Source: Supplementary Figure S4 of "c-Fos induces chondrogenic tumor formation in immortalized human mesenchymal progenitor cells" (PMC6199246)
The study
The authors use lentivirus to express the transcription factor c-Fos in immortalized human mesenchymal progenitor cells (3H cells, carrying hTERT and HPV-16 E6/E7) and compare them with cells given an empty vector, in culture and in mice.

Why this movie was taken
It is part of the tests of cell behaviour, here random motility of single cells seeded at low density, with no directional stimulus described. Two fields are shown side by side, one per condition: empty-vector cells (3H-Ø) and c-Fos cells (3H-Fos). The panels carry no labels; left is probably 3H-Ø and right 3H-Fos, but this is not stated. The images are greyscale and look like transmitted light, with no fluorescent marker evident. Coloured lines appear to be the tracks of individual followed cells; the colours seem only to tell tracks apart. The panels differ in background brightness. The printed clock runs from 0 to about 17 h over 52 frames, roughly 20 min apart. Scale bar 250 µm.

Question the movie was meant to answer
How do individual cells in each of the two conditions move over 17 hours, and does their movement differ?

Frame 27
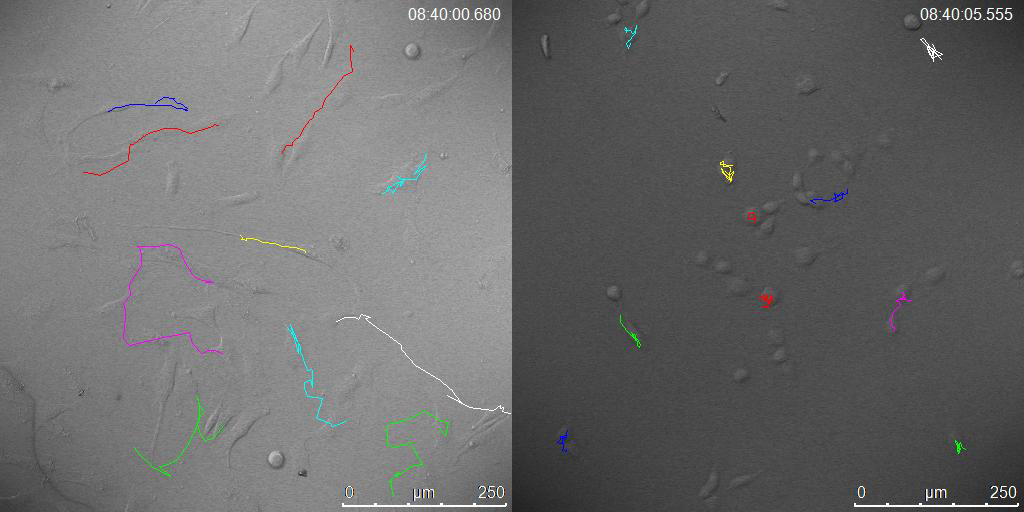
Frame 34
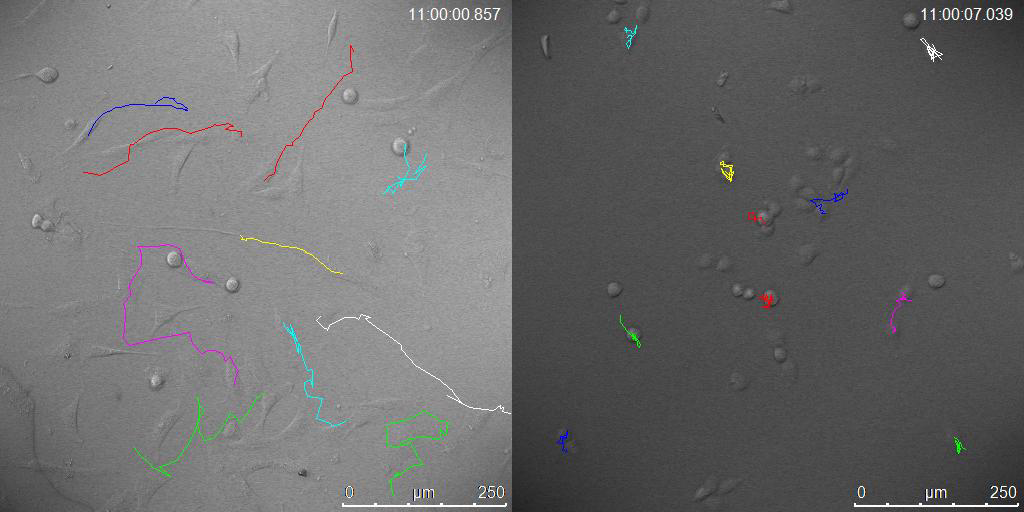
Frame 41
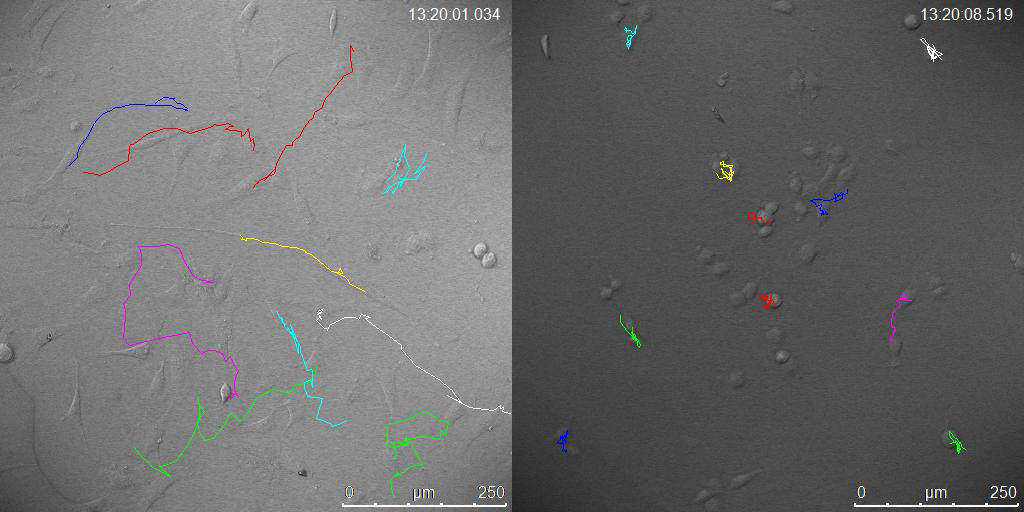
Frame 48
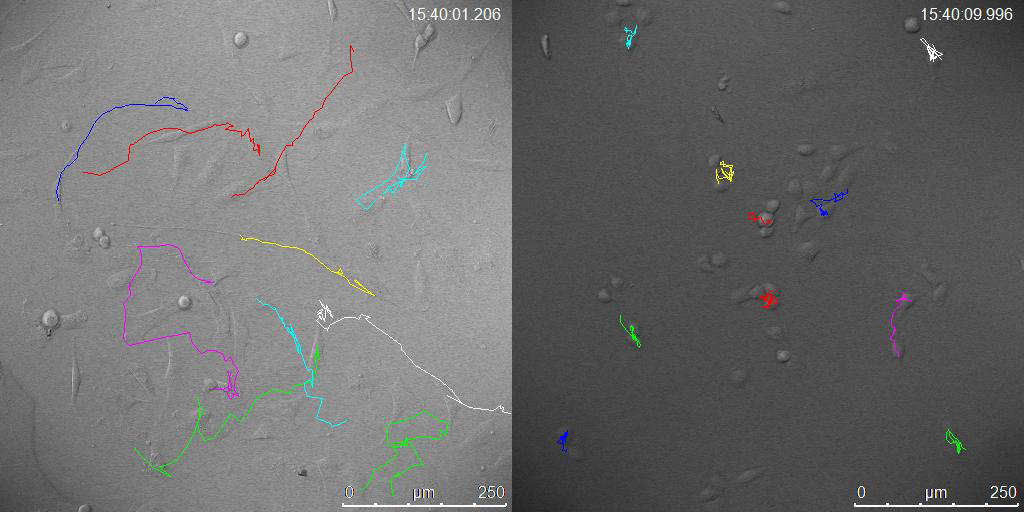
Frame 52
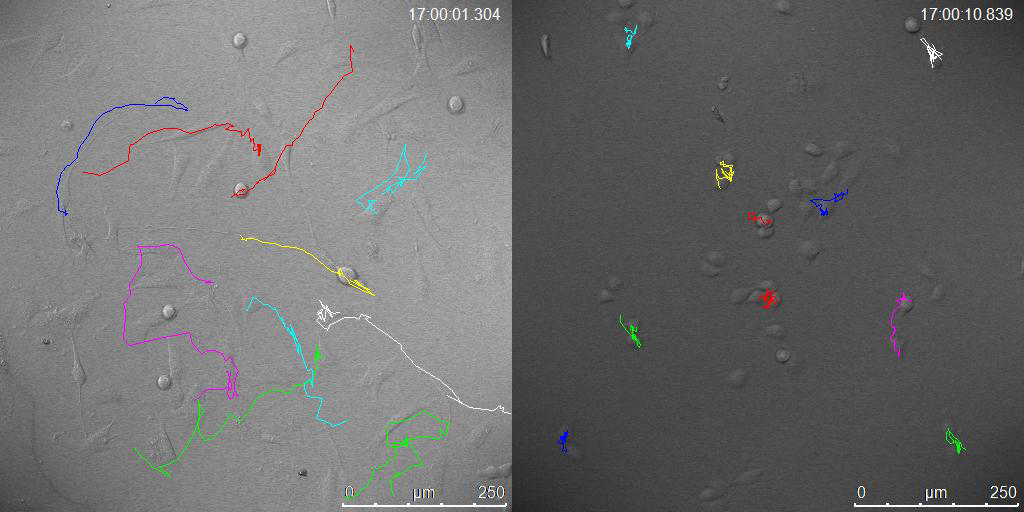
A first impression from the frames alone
A three-cell group tightens and its central cell stays rounded for about 8 h without clear division. Seen: three touching cells start with a broad, flat member. That cell is bright and round by about 9:00, shifts roughly 15 µm into the gap between its two neighbours, and still looks round at 17:00 with no clear cleavage. From about 12:00 the neighbours also look smaller and more contrasted, and the three stay in contact to the end. Established knowledge: mesenchymal cells compact through cadherin contacts during precartilage condensation, and prolonged rounding can also mean mitotic delay or death. Inference: this could be a small-scale compaction with cell-cell adhesion outcompeting substrate adhesion, or a mitotic block held in place by neighbours. The notes treat low motility as a traction or polarity problem and do not describe this group.

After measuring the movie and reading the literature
A cell rounds up but never divides
In the field of c-Fos cells one cell abruptly balls up as dividing cells do and is still undivided 8 hours later, while its two touching neighbours drift apart instead of being drawn in, so this looks like one stalled division or a dying rounded cell and not a group of cells compacting.

What cannot be tested comes first: there is no chromatin, viability or adhesion marker, and no second movie. Mitosis, arrest and death are judged from shape only.

Seen: in the 3H-Fos field (right panel by the legend) a tracked cell touching two neighbours is flat to frame 27 and a bright ball from frame 28. It stays a ball in all 25 remaining frames, 8 h, with no cleavage visible once the track colour is suppressed. Its brightness steps from 6-9 to about 20 and stays, whereas the same measure rises and falls in 3 of 3 traced cells that visibly divide.

The group does not tighten as a whole. The ball lies closer to each neighbour, but the neighbours separate from 33 to 46 µm and show no lasting loss of area. Some separation preceded the rounding (0.23 µm per frame) and it was faster afterwards (0.57), with stage drift at most half a pixel. So wedging by the ball is at most part of the cause. In favour of compaction, the neighbours brighten and mostly stay in contact. In tracked mesenchymal condensation cells move toward the centre, the opposite of what these neighbours do.

Of 11 right-field rounding events listed, 8 divided after 1 h to 2 h 40 and 3 stayed round to the end. One of the three has no visible contact, so a group is not required, though this is a single cell near the clock text. Another was already compact, and a separate slowly rounding cell, not counted, did divide. The list is hand-read and incomplete.

My reading, inferred: a mitotic-type rounding that did not finish (0.65), or loss of adhesion or death without mitosis (0.25). A c-Fos effect is not shown: the empty-vector field has two late rounders undivided for 9-10 frames and the log-rank p is 0.36. Light stress is possible, but onset time and duration are uncorrelated among completed divisions. Both lines carry E6/E7; E6 is reported to prolong mitosis in RPE1 cells, the nearest known result.

The paper plots this experiment only as displacement (Fig 3f). Fig 2 and Supplementary Fig 2 report proliferation, cell cycle and heat-shock death, not rounding time. The tracked cell was nearly stationary while flat, so the event does not overturn the motility result. It is real, ordinary and unexplained: one new example of delayed or failed division. A histone reporter with a viability dye, in many fields of both lines, would decide.

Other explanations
1. Adhesion-driven compaction (first reader), about 0.07. For: contact persists, neighbours brighten, centre approaches neighbours. Against: neighbour-neighbour distance rises 33 to 46 µm, areas not lastingly reduced, an isolated cell also rounds for 9 h (1 of 3 long rounders). N-cadherin block and matched empty-vector groups: not testable here.
2. Death or loss of adhesion without mitosis, about 0.25. For: never re-spreads; interior turns mottled (partly track overlay). Against: no blebbing, fragmentation or loss over 25 frames at this resolution; abrupt onset like dividing cells. The paper's c-Fos cells show few annexin/DAPI-positive cells without heat shock, fewer than the control (Suppl. Fig. 2h), a population result that does not rule out one cell.
3. Light or culture stress as a contributing cause, about 0.3 (overlaps 1st explanation and rival 2). For: 3 of 3 long right-field rounders start at frame 25 or later, and left-field cut-off cells start at 43 or later (early starters had more time to be seen finishing). Strong fluorescence light prolongs mitosis. Against: 5 of the 8 completed right-field divisions begin at frame 28 or later; onset versus duration rho 0.35, p 0.40, n 8. Light dose not found in the passage read.
4. c-Fos-specific mitotic defect: not shown. Log-rank right (8 ended, 3 cut off) versus left (8 ended, 4 cut off) p = 0.36; one field each.
5. Division hidden along the optical axis, about 0.03: no extra daughter appears in 8 h.

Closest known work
Nearest: PMC13288778 (opened, passages): HPV16 E6 in RPE1 cells destabilises CENP-E, causes congression failure and prolongs mitosis. Same: E6-expressing hTERT-immortalised human cells, live imaging. Differs: labelled chromatin, E6 alone, other cell type, no c-Fos, a population delay. What is left as new is only one (at most three) hours-long undivided rounding in E6/E7 mesenchymal cells with c-Fos, cause untested.
PMC4433180 (opened, passages): hTERT/E6/E7 human mesenchymal line becomes aneuploid, with mitotically defective near-triploid cells; no comparable time-lapse in the passages read.
PMC11053578 (opened, passages): review of polar chromosomes with HPV16 E6/E7.
PMC10620154 (opened, passages): strong light prolongs mitosis in RPE1, 28.8 versus 19.8 min with ascorbic acid.
PMC7432906 (opened, passages): MSC condensation by cell tracking; cells migrate toward the centre, here neighbours separate.
PMC3006339 (not opened, abstract): slippage versus death in drug-induced mitotic arrest.

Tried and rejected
Whole-group compaction: rejected on neighbour distance and area. Neighbour contact as a requirement for long rounding: one isolated counterexample. Wedging by the rounded cell as sole cause of neighbour separation: narrowed, because separation had begun slowly before rounding. c-Fos versus empty vector: not significant. Lengthening with recording time: not significant. Stage drift: at most 0.5 px. Thresholded area with overlay was uninformative and replaced by luma images. Automated left-field detection was swamped by track lines and not used for counts. A check gave no output. Searches for c-Fos with prolonged mitosis gave no direct match.

